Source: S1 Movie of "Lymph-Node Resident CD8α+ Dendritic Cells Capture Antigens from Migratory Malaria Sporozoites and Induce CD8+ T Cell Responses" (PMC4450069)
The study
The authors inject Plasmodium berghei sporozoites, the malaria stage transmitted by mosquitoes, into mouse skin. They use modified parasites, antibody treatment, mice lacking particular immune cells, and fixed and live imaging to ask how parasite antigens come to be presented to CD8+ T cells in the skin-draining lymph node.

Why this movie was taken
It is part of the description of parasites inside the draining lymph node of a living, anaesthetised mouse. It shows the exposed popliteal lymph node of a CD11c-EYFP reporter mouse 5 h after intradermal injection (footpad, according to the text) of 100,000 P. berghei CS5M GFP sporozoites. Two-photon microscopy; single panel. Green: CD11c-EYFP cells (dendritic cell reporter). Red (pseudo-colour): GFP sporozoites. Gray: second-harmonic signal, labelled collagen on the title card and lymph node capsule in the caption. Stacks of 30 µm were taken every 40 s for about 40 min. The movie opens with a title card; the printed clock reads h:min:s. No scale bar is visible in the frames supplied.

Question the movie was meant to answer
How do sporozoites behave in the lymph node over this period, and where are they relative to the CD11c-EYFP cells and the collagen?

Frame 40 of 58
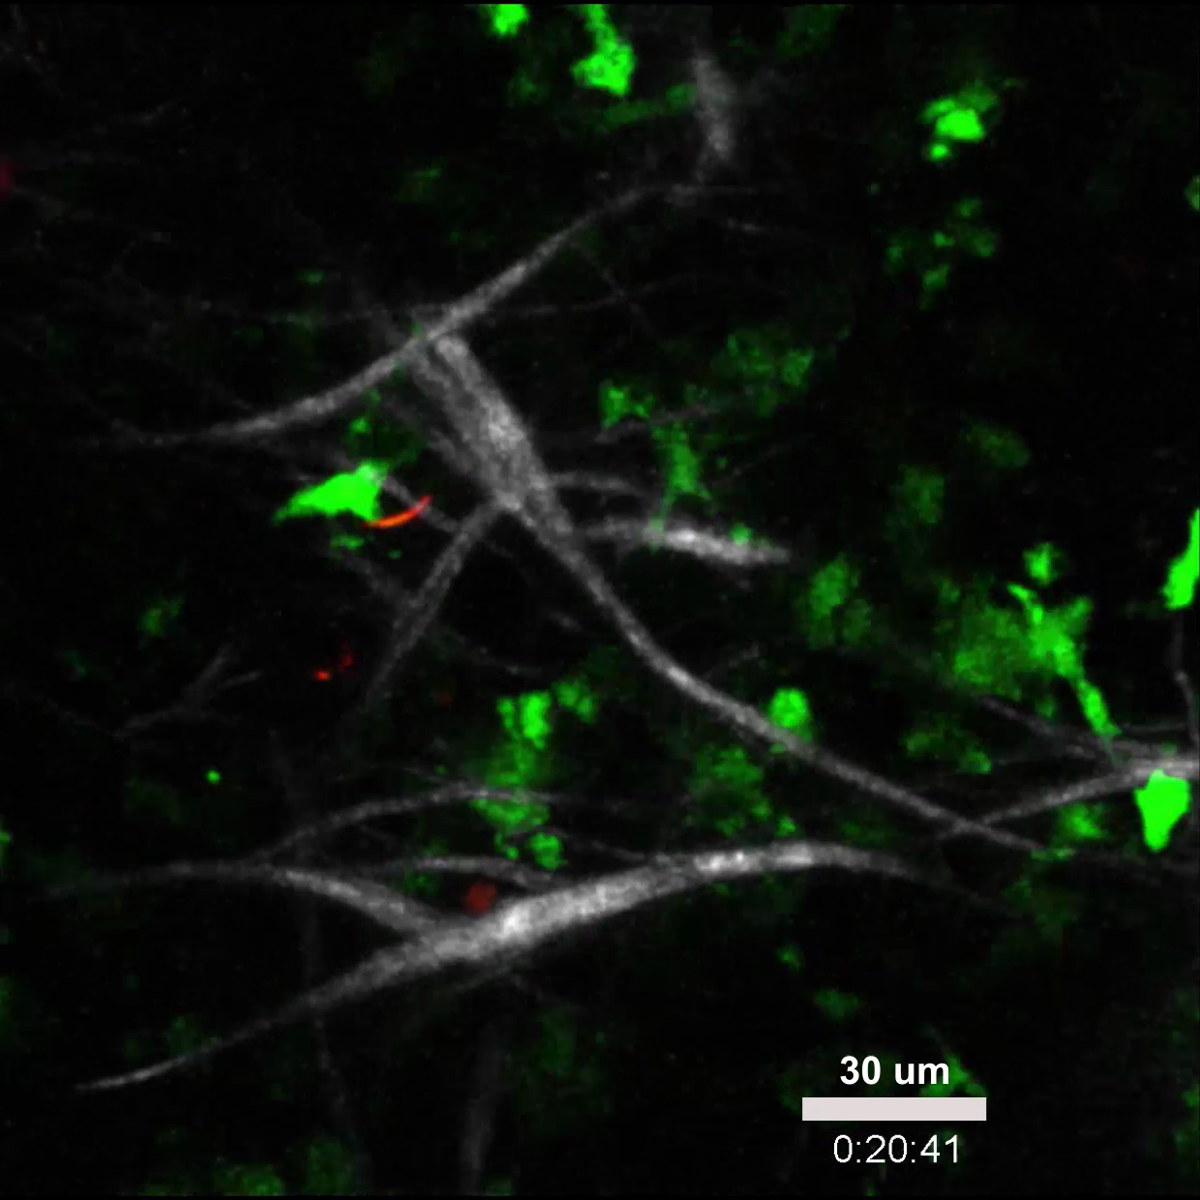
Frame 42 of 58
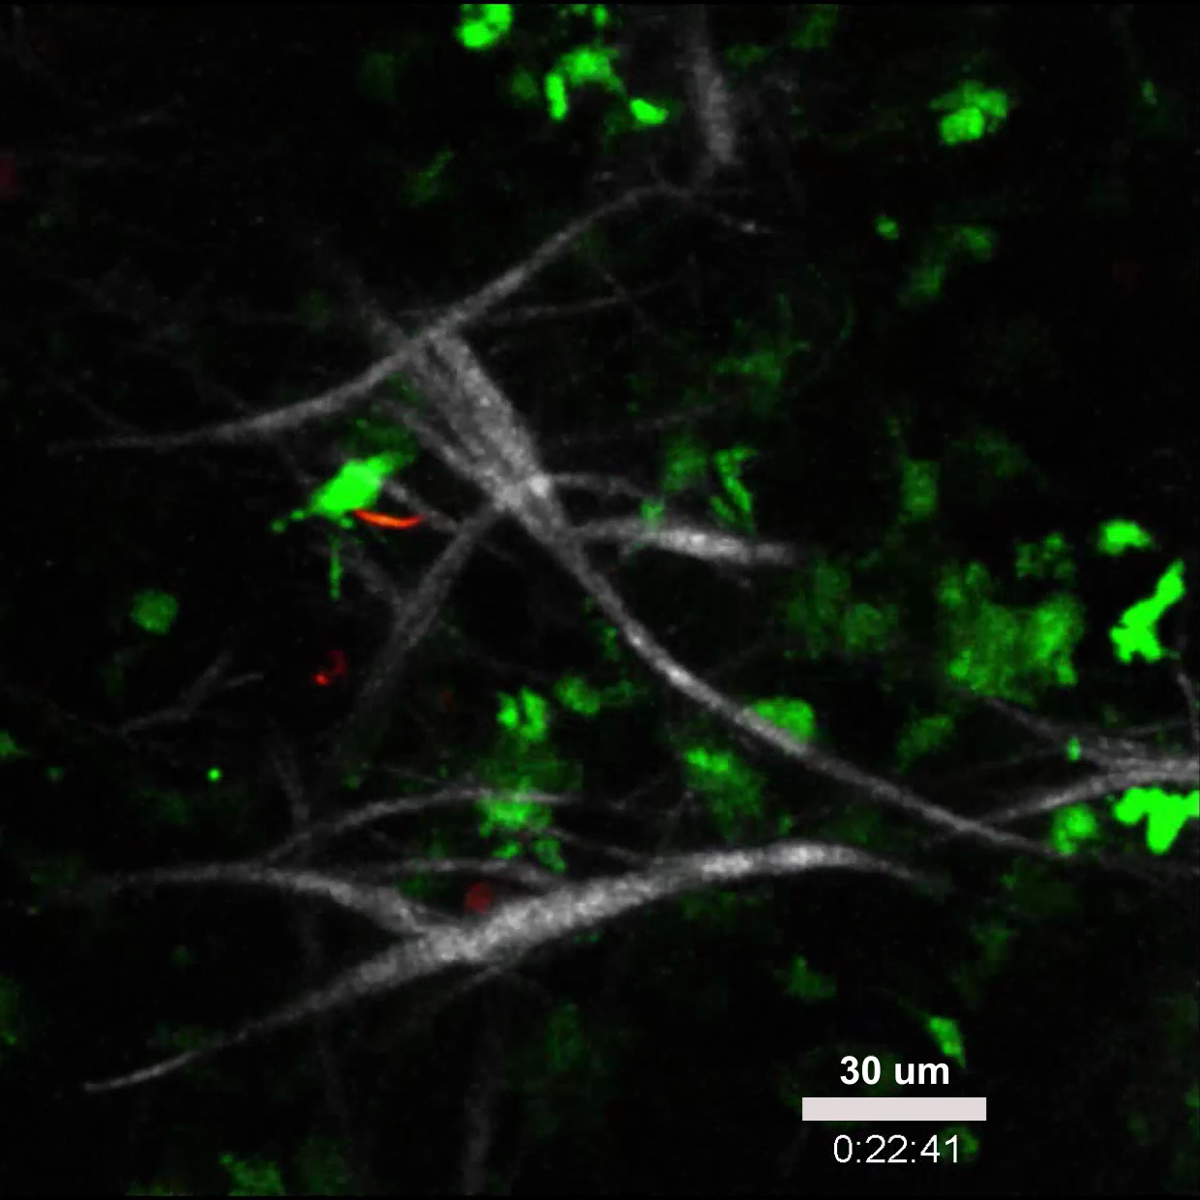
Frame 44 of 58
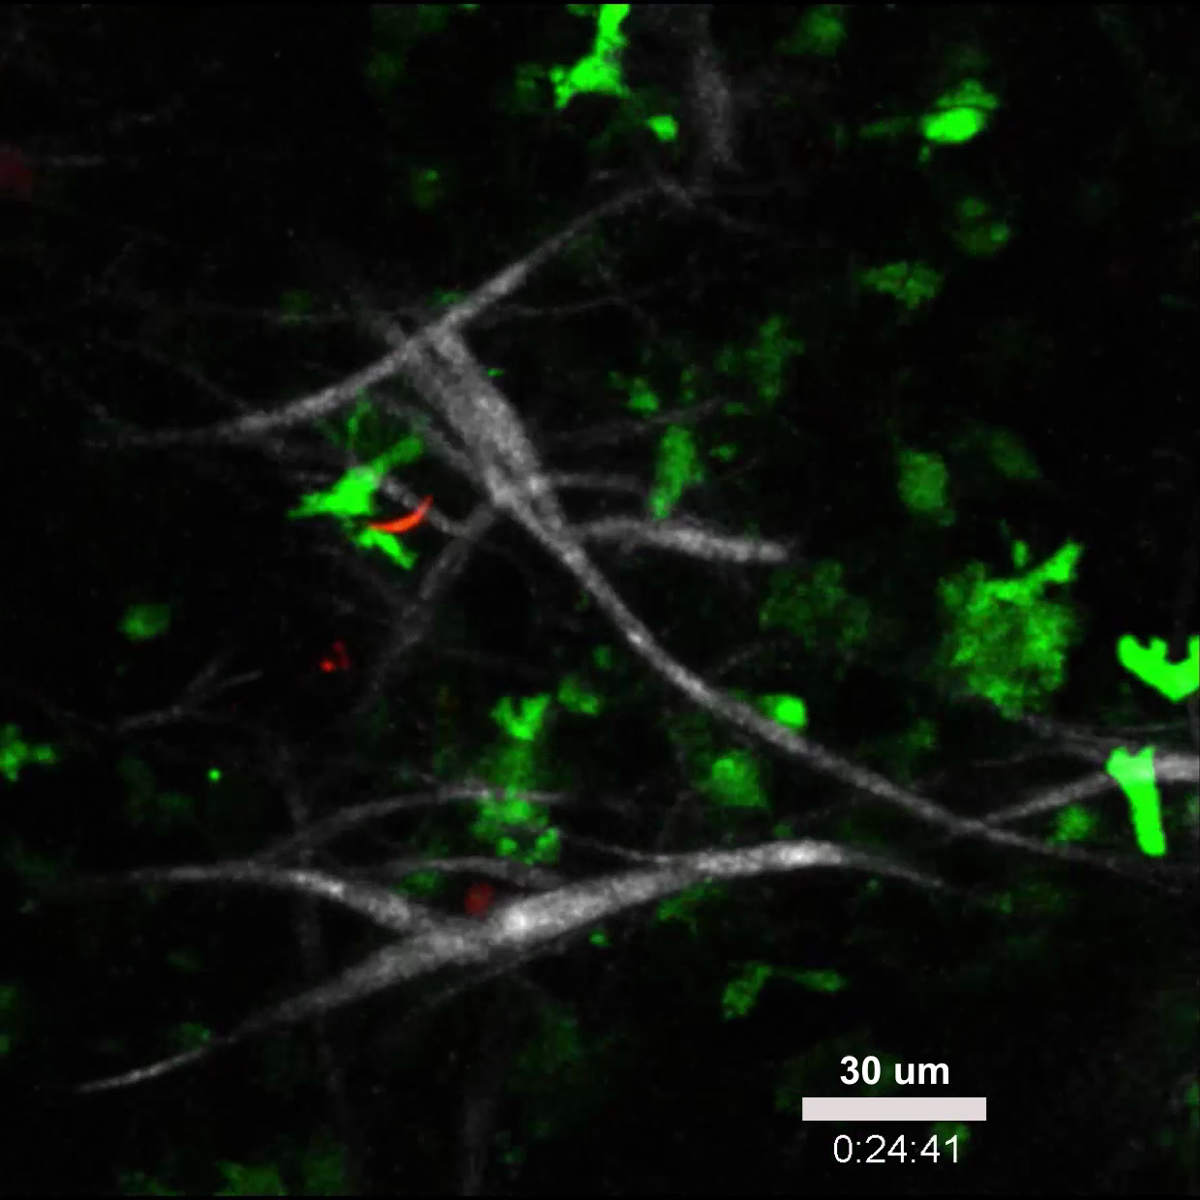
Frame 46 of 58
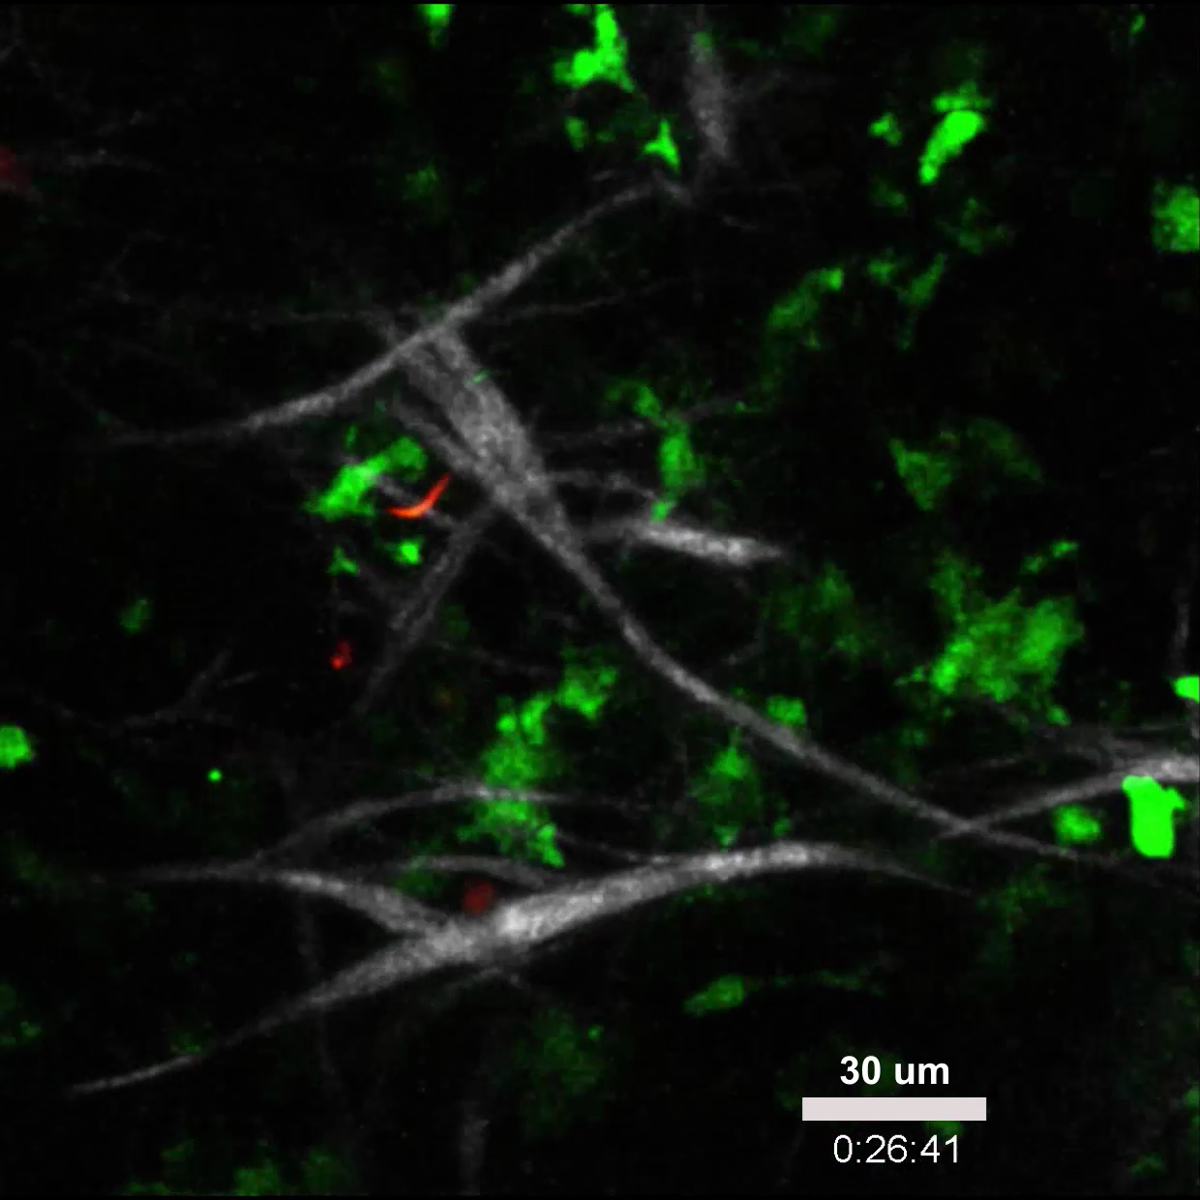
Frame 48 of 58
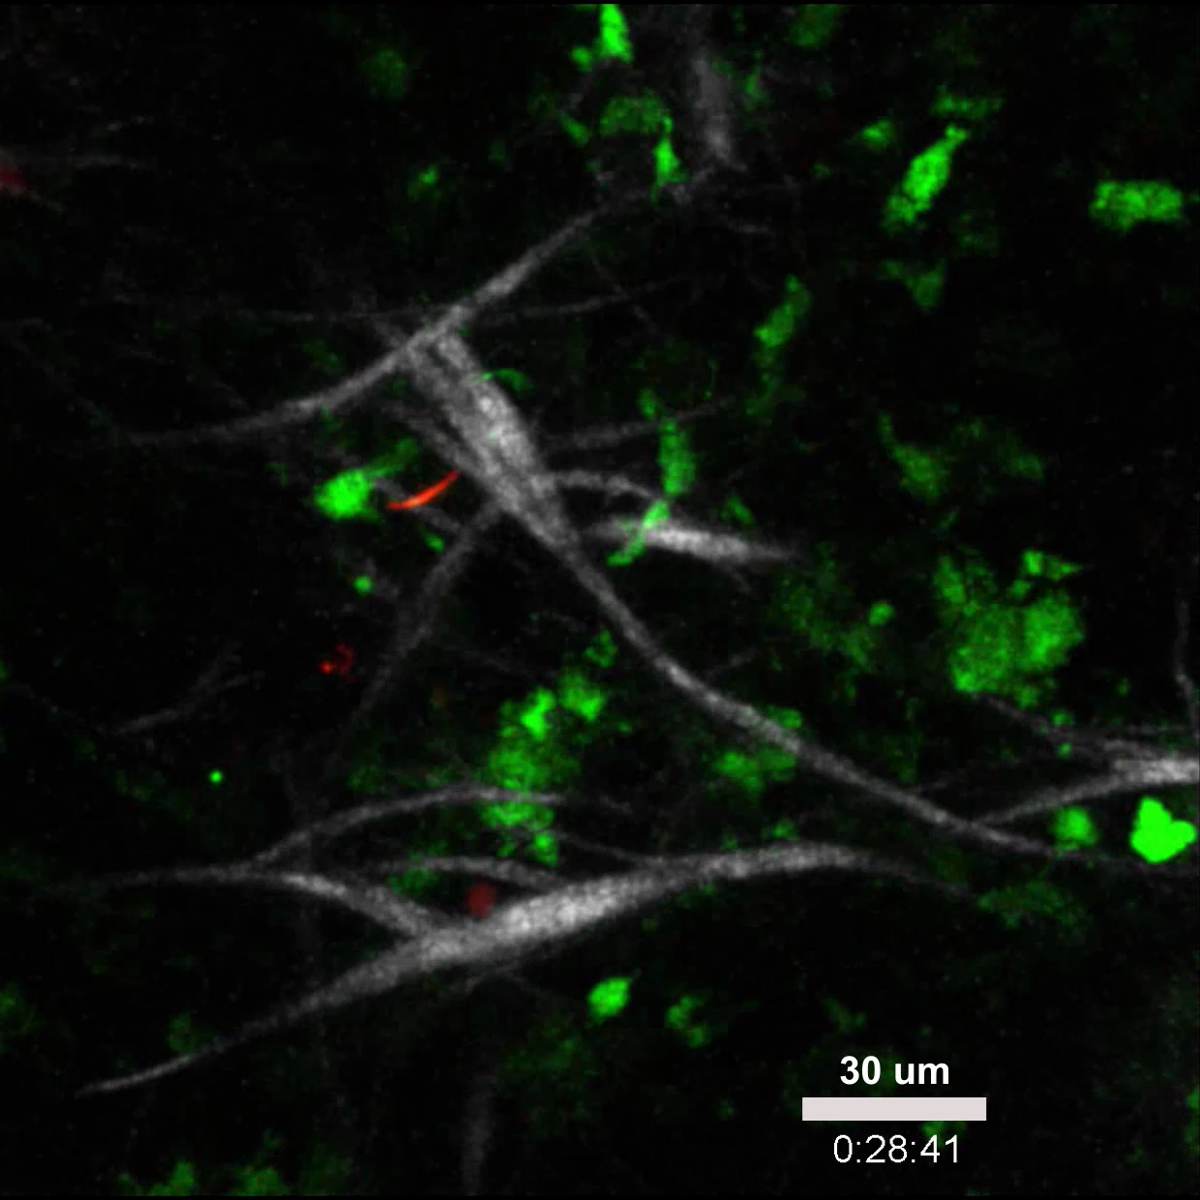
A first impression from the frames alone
The sporozoite retraces one track in both directions over more than a body length, with no turn caught at either end. Seen: the parasite runs from the bundle to the EYFP cell by 20:41, dwells there, goes back along nearly the same line by 31:21, retreats partly by 36:41 and crosses the bundle by 38:41. It travels mostly lengthwise. Known: gliding sporozoites normally move apical end first, and back-and-forth motion is usually described as patch gliding over about a body length. Inference: shuttling over a longer track means a U-turn hidden in a 40 s gap or in the pivoting beside the cell, a true reversal of the motor, or passive pushing inside a narrow channel such as a sinus or conduit edge. The notes compare the short early shuttling with patch gliding but do not ask how the long reversals are made.

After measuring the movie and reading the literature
Malaria parasite shuttles slowly in a lymph node
In a living mouse lymph node, one malaria sporozoite (1 of 1 followed in this movie) moved slowly back and forth along almost the same corridor, changing direction six times in 39 minutes, but the movie cannot show whether it reversed, turned round unseen or was pushed.

A sporozoite normally glides with its apical end in front, at a micrometre or more per second. The first reader noticed that the single intact parasite in this lymph node movie goes back along its own path. For this one parasite (1 of 1) that is correct. It travels 18.5 um from the collagen bundle to the CD11c-EYFP cell and 18.6 um back, about 1.45 body lengths each way, then 8.0 um back and 10.4 um across the bundle. There are six reversals above 5 um in 39 minutes, the first on the far side of the bundle. They are identical at four detection thresholds, while stationary debris measured in the same way stays within about 3 um. Motion is 82% lengthwise.

"One track" should be softened. Compared with the nearest single outward pose, returning bodies lie 0.5-2.5 um away on average and up to 5.1 um; the last crossing is 5 um off. This is a shared corridor seen in projection, and depth overlap is unknown.

How it reverses was not tested, and cannot be here: there is no front marker, printed gaps are 40 or 80 s, and no immobilised parasite was filmed. My substitute marker, the brightness profile, failed its control. An ordinary fast U-turn would fit in a gap; the curvature flip at frames 39-40 and the shortening to 8.4 um at 32:40 fit turns, though also a roll or tilt. Against turns, all six would have been missed. Pushing by unlabelled lymphocytes is possible at these speeds (median 2.5 um/min); the labelled EYFP neighbour does not move in step with the parasite. A tight channel is less likely, because the body is bent one way going out and the other way coming back at similar places.

My best reading is slow bidirectional sliding (about 40%), ahead of hidden turns (30%) and pushing (25%). The authors state that parasites here did not glide and were slow, and blame the tissue; Fig. 3G is a still of the field. The node was at 30 C, another possible cause of slowness. The nearest known motion is patch gliding over one adhesion point, in vitro. What is left is one longer-range example in tissue, mechanism open. It did not repeat in the other parasite movie (0 of 1).

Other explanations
1. Hidden U-turns, apical end always leading (about 30%). For: at 1.7 um/s (Matrigel) a turn of body scale takes roughly 10 s (inference), well inside a 40-80 s gap; concavity flip at 39-40, also explained by a roll; length 8.4 um at the 32:40 reversal, also explained by tilt. Against: six of six turns would have to go uncaught; net pace only 2.5 um/min.
2. Passive pushing by unlabelled lymphocytes or stroma (about 25%). For: 2-10 um/min is in the lymphocyte range (established knowledge); no immobilised parasite was filmed. Against: debris does not move comparably, lengthwise bias is strong, and the labelled EYFP neighbour is not correlated; unlabelled cells cannot be tested, and a rod in a crowded gel could show the same bias.
3. Rigid narrow channel: weakly disfavoured. Arch going out (38-39) and cup coming back (46-48) at similar xy places; those poses differ by up to 4-5 um; projected length at the bundle differs (8.4 um at 52, 12.2 at 54). A roomy sinus or cell-edge corridor remains possible and is compatible with readings 1 and 2.
4. Drift, repeated or reversed frames (about 5%): no repeated movie frames, clocks advance, debris stable. Depth is hidden: xy overlap may not be 3D overlap.

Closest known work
Nearest: PMC8557484 (opened): patch gliding, back and forth over a single adhesion point, typical of haemolymph sporozoites. Same: repeated reversal. Differs: in vitro, fast, one point. What is left as new: one unmodified-motility sporozoite in living lymph node shuttling over about 1.45 body lengths.
PMC4450069 (opened): source; slow, non-gliding motility, shuttle not described.
PMC4943629 (opened): coronin(-) salivary gland sporozoites go back and forth over one adhesion site on glass.
PMC11631758 (opened): model of Toxoplasma actin flow explaining back-and-forth gliding, with Plasmodium cases; not in tissue.
PMC4594146 (opened): skin motility becomes confined, then slow; circles and meanders; no straight retracing in the passages seen.
PMC5438254 (opened): limping gliding in a tagged line; not reversal.
Opened by keyword, no matching report in passages returned: PMC10205706 (20), PMC3116815 (21), PMC3402405 (25), PMC5262382 (29), PMC8033522 (34), PMC5464670 (35), PMC8033530 (39). These were not read in full.

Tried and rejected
Polarity from the brightness profile: uninformative. In six near-still pairs the match was positive in 5 and -0.78 in one (42-43), so it cannot tell a turn from a reversal.
Body axis as a turn test: it stays between -8 and 36 degrees in 36-58, but cannot see a 180-degree flip.
Parasite moved by the EYFP neighbour: step correlation 0.17 and 0.03, no support.
Shortening as a bundle overlay artefact: frame 58 lies across the bundle at 12.0 um, so overlay alone need not shorten it; dimming may still contribute.
Repeated frames: only the static title card. Depth: not testable in a projection.

